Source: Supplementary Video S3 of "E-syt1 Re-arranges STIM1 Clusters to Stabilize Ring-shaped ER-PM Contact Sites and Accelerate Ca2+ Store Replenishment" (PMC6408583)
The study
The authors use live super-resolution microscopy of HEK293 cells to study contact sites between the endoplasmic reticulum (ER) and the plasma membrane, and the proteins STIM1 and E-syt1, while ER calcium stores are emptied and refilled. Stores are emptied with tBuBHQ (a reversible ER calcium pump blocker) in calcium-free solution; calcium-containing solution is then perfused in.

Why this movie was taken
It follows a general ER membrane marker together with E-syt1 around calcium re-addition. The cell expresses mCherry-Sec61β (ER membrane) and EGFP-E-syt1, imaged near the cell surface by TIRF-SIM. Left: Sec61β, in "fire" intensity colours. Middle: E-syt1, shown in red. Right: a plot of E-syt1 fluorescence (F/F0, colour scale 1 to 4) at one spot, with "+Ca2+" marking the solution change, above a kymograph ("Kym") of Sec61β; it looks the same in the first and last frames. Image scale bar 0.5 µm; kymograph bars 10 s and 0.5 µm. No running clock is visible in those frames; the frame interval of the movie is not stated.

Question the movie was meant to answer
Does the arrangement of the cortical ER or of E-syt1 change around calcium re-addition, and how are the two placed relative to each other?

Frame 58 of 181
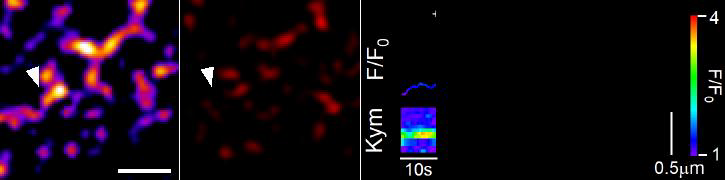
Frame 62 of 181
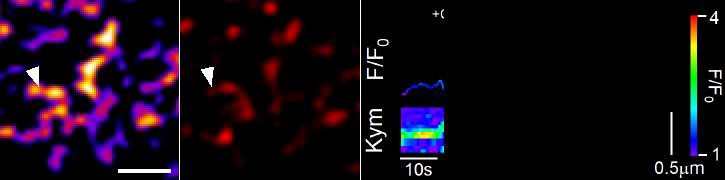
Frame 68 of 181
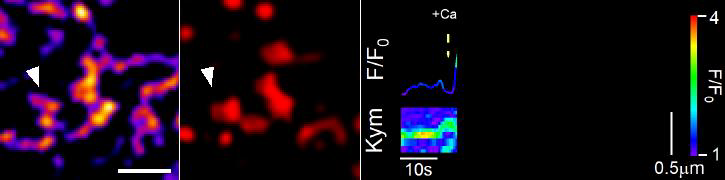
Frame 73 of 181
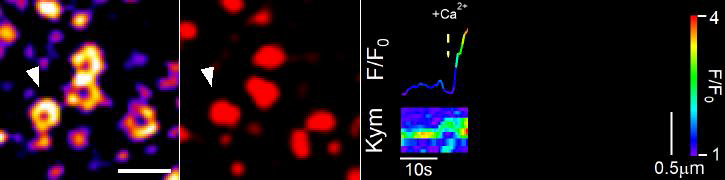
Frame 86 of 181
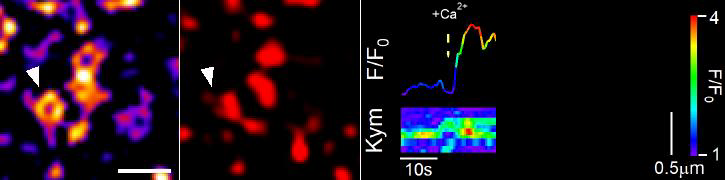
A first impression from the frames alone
After calcium returns, cortical ER tubules become small Sec61β rings with E-syt1 concentrated over the holes. Seen: tubular Sec61β at frames 67-68 becomes closed rings about 0.2 µm across by frames 73-78 at three separate contacts, each with a large E-syt1 punctum over it. Before calcium, rings were rare and held little E-syt1. Established: E-syt1 binds the plasma membrane more strongly when cytosolic calcium rises. Inference: captured tether may define a disc-like contact core that excludes or flattens the ER and curls tubules around it. A similar size at separate sites hints at a preferred contact diameter, but the holes are close to the resolution limit.

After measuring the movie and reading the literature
Calcium return curls surface ER into small rings
At four places in one calcium-starved human cell, returning calcium turned membrane tubules just under the surface into rings about 0.2 micrometres across around patches of the tether protein E-syt1, which is the published main result of the source paper.

Cause and mechanism cannot be tested here: the paper has no E-syt1 knockdown, calcium-binding mutant or mock perfusion for rings, and the raw frames are not available.

What is seen is clear. In this one cell, the cortical ER is a restless net of tubules until calcium returns. Then, at 4 of 4 bright E-syt1 patches followed, it becomes small rings. A detector finds 0.2-0.4 rings per frame before the response and 2.7 per frame in frames 71-80. The rise survives other thresholds, and brightening the early frames gives only 0.52 per frame.

E-syt1 is brighter over the hole than the rim in 3 of 14 detections before calcium and 29 of 29 in frames 70-80, but these are repeat views of four sites and every one includes near-saturated E-syt1 pixels. Later, without clipping, the count is 61 of 81; random places give about a quarter. Shifting E-syt1 in time changes little, so the match is between lasting sites, not individual frames. Off these sites in frames 81-130, only 1 of 15 rings holds E-syt1.

Timing does not show that E-syt1 acts first. It clearly precedes Sec61β at one site, follows it at another, and is too close to call at two.

Other movies agree in part. With a luminal marker, 94% of later rings hold E-syt1 against 6-9% of earlier loops. STIM1 rings appear in S2, but E-syt1 exceeds the rim in only 27-49% of them after frame 140. One site in S5 opens into a ring by eye. STIM1 without E-syt1 overexpression shows no rings.

The interpretation is therefore partly supported. Depletion of bulk ER markers in E-syt1 patches is seen. Whether the core is flattened ER, ER dipping inwards as the authors draw, or partly a reconstruction effect is unknown. A preferred diameter is not supported: rims lie about 205 nm apart, but loops before calcium are the same size and the detector misses synthetic rings below 180 nm.

None of the observation is new. It is the title result of the source paper, shown for this experiment in Fig. 3b and this video's legend, with Sec61β rings of 282 ± 31 nm in 131 cases, measured outer edge to outer edge. Ordinary-resolution images of the same markers in Fig. 2b show enlarged contacts without visible rings. The nearest independent paper opened, PMC8995094, cites the rings and questions the 12 nm approach.

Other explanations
1. SIM reconstruction hollowing of a bright disc (about 0.15 as main cause). For: holes near the resolution limit, Sec61β brightens as they form. Against: seen with mCherry and EGFP; gain-matching gives few rings; E-syt1 itself mostly peaks at the centre when unclipped (61 of 81). Raw frames unavailable; not excluded.

2. Chance network loops (about 0.03 for the four sites). Pre-calcium loops rarely hold E-syt1 (3 of 14). Some later detections off these sites probably are chance loops (1 of 15 with E-syt1 in the hole).

3. Mechanical effect of the solution change (about 0.05). For: a frame-difference jump at frames 60-62 (26-27 against about 17). Against: rings close about 8-10 frames later, at E-syt1 patches. No mock perfusion.

4. Display saturation making E-syt1 look like a solid disc: affects every ring in frames 70-80; not the unclipped later ones.

5. True preferred diameter: cannot tell.

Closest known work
PMC6408583 (opened, the source): same finding, same movie, ring diameters measured. Nothing in the observation is left as new; only the flattened-core and preferred-size ideas go beyond it, and both are untested.

PMC8995094 (opened, passages; Henry et al. 2022): nearest independent paper. EM of E-Syt1-expressing HEK-293T cells; cites the rings, finds enlarged cortical cisternae at a constant 12-15 nm gap and questions the 12 nm approach. No rings measured in the passages I read.

PMC6863393 (not opened, abstract opening only): yeast tricalbins form curved ER-PM contacts; different organism.

PMC6658532 (not opened): septins and STIM1-Orai1 junctions; different subject.

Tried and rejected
E-syt1 leads Sec61β: first read from the marked site alone, withdrawn after testing four sites at three mask sizes. Frame-by-frame coupling: not shown by the time shift. Repeated or spliced frames: none. Brightness-driven detection: gain matching and thresholds. Random placement: 0.23-0.33 hole brighter than rim. Preferred size: set aside after synthetic rings. First run on other movies failed on scale-bar detection, repeated in a check. S1 was not opened and S5 not quantified.

